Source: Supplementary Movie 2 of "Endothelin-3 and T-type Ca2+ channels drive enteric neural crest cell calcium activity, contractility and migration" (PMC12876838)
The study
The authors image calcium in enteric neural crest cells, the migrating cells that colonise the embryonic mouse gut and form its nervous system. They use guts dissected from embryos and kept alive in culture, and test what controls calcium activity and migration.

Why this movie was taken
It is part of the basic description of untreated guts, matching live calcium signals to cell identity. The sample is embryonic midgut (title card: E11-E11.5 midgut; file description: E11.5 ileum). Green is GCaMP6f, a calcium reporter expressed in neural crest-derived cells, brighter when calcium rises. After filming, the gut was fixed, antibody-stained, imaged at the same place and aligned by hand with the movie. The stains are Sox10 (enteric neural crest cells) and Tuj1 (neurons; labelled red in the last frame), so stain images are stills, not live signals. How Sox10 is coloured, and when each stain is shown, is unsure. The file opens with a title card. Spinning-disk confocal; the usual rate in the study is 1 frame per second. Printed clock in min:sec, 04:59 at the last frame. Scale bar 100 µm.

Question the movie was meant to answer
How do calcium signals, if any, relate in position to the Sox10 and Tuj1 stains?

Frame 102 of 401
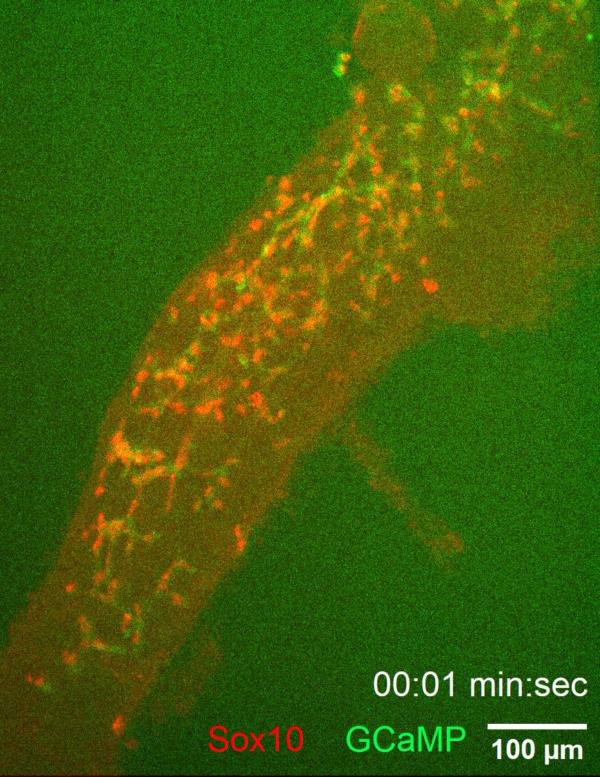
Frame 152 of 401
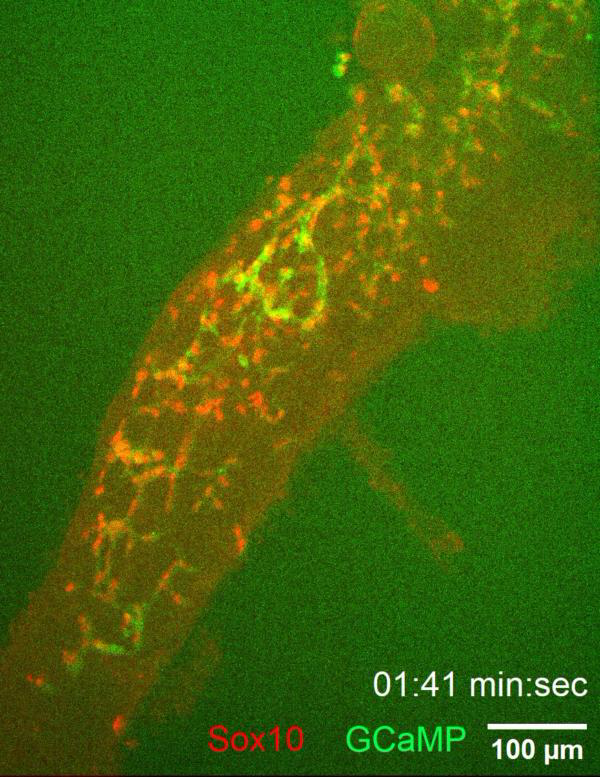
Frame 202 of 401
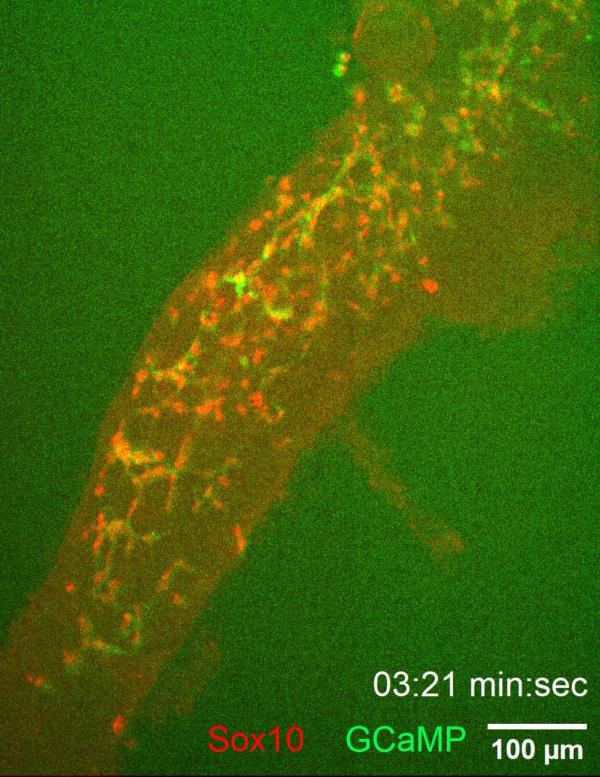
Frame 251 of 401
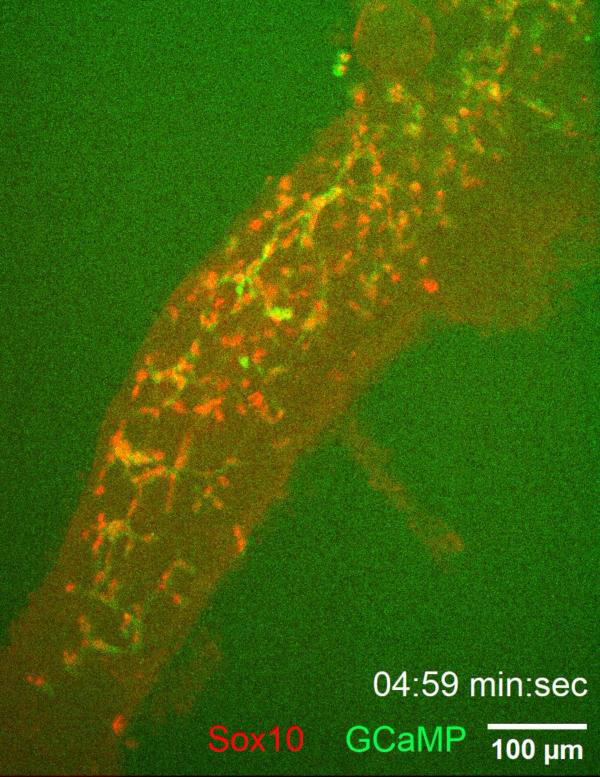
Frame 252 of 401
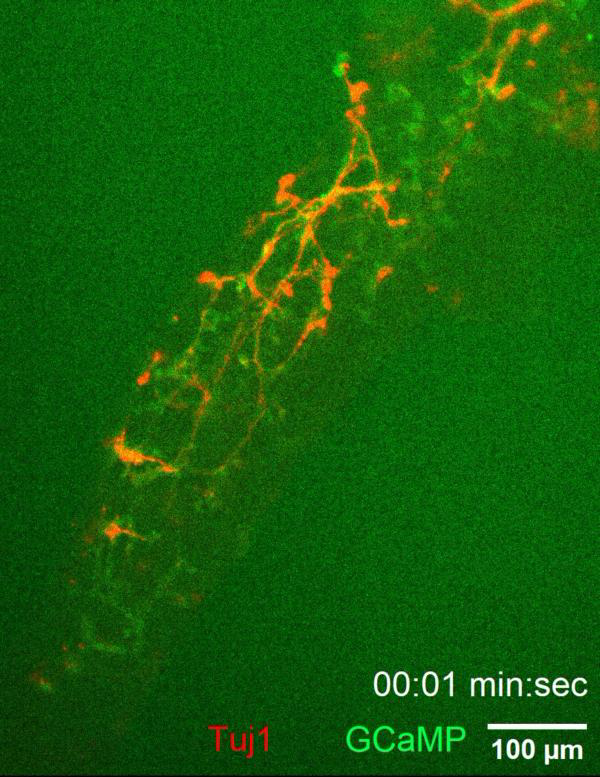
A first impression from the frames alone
A fast coordinated calcium rise crosses one closed loop of crest cells and stays almost confined to it. Frames show the near arm and bottom of the loop bright at 01:33 and the far arm by 01:35. The peak is near 01:37, and the whole loop is close to baseline by 01:57. The measured order gives roughly 20-30 µm/s, close to the limit of 2 s sampling. Many Sox10-positive cells just outside and inside the loop stay dark. Outside it, the main brightening is in thin processes toward the sparse end. Cell-to-cell calcium waves by gap junctions or released ATP are known in other tissues, but free ATP would be expected to reach the quiet neighbours as well. The sharp boundary suggests (inference) a physically linked group of cells, a functional unit inside the network. The background does not predict such a unit, and this happens only once in five minutes.

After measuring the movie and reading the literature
One rare calcium wave in gut crest cells
In one cultured embryonic mouse gut, one calcium wave in five minutes crosses about 20 Sox10-positive spots within roughly 5 seconds and stops; the paper already reports rare waves of this kind, and nothing here shows that these cells form a fixed group.

What cannot be said comes first. There is one event in one gut, so the test a fixed cell group needs, the same cells firing together again, cannot be run. The carrier of the signal is also untested.

What is seen is clear. Migrating crest cells mostly flicker singly. At about 93-99 s a patch lights together, in both passes of the recording, with no repeated live frames and nine times the area of the next largest blob. Half-rise comes later with distance from a node on the left, 91.8 s to about 94.5 s over 60-90 µm, roughly 20 µm/s. The front is not clean: a few near patches are late, and one spot about 90 µm away is early. Participation falls from 22 of 26 Sox10-positive spots within 60 µm to 3 of 17, 1 of 22 and 0 of 44 further out.

The first reader was therefore right about speed, confinement and rarity, but the shape is not a closed ring, and most close neighbours do join.

The fixed-unit reading is not supported. Outside the event, members correlate at 0.077, other pairs at 0.02-0.03. That is low, yet above a time-shift null, so the unit is unproven and not disproved. Lower resting reporter signal explains some silent neighbours, but 7 of 29 well-labelled spots within 90 µm stay dark, 3 of them active at other times. Some selectivity is therefore real, perhaps refractory. Members also carry more Tuj1, so neurites may take part.

Three earlier transients of the node did not spread. Coincidence with a rising second cell is tempting, but that cell later stays high while the node fires and no wave follows.

The paper already reports this class of event: transients that sometimes propagate radially to neighbours, with a rate, in line with earlier work I could not open. That rate predicts about one wave here in five minutes; one is seen, which is consistent but weak evidence. Of four other movies opened, one has a comparable event, with a movement caveat, and one a smaller one.

Quiet neighbours do not exclude ATP, since a local release can die out (established knowledge).

Verdict: one good example of a known, rare wave, about 75% likely as a description. Its carrier and membership remain open.

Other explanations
1. Fixed, physically linked unit: about 12%. Needed test: repeated events with the same members. It cannot be run, because there is only 1 event. Substitute test: correlation outside the event, member-member 0.077 (21 members), member-non-member 0.027, non-non 0.021 (30 non-members); 0.62 with the event. Result in favour of the rival: 0.054 exceeds a time-shift null (97.5% limit 0.020; 0 of 500 shuffles as high), though shared frame noise is not removed by that null. So the unit is not shown, and not excluded either.
2. Reporter level or focal plane sets the boundary: contributor about 40%, not the whole cause. For: median mean-GCaMP 37 in members, 20 in non-members within 75 µm (pre-event baseline p = 0.003). Against: of 29 spots with baseline above 25 within 90 µm, 17 join, 5 are intermediate and 7 stay silent, at 50-90 µm; 3 of those 7 show clear activity at other times. The nearest, at 50 µm, had fired at about 71 s, so refractoriness is possible.
3. Spread along neurites: about 12%. For: Tuj1 signal 87 in members, 50 in non-members (p = 0.013); thin lit tracts are Tuj1-positive. Against: some strong Tuj1 branches and somata stay dark and the bright bottom cell is Tuj1-poor. The paper's tetrodotoxin insensitivity is for overall activity, not for waves.
4. Drift, splice, focus jump or scaling: under 2%; background stays flat in the difference images.
5. The argument that quiet neighbours exclude ATP is not sound: local ATP can dilute and degrade (established knowledge), and most near spots joined. Bath ATP at 1 mM lights the network but is a global dose. ATP was not tested for this event.

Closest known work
Nearest opened paper: PMC12876838 (the source). Same cells, stage and event class, with a rate. Left as new: only a description of one example (seed history, reach, participation by distance), no new phenomenon.
Hao et al. 2017: original crest-cell waves with purinergic dependence, known only through PMC12876838 and PMC11363105; not found in my PMC searches, not opened. It may already map wave reach or membership.
PMC11363105 (opened at passages): E11.5 GCaMP6f activity insensitive to tetrodotoxin; no bounded crest wave in those passages.
PMC4370736 (keyword search only): no match for calcium wave, gap junction or connexin.
PMC6299091 (abstract opening only): synchronised calcium oscillations with Connexin-43 in feather mesenchyme; different tissue.
PMC9988258 (abstract opening only): embryonic retinal waves; different tissue.

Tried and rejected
Repeated frames: none in the live section. Second event of this size in the same gut: none. Member coupling outside the event: small, but above a shuffle null, so not a clean negative. Coincidence gating: weakened by the later high bottom cell with no wave. Movie 4 frame 233 is out-of-focus haze, rejected; Movie 4 frame 261 kept with a movement caveat; Movie 1 frame 501 is only a few cells. Movie 6 frame 399 follows a clip change, not counted. First scan printed nothing and was repeated. Positive control: the detector finds the ATP rise, about 139,000 µm².

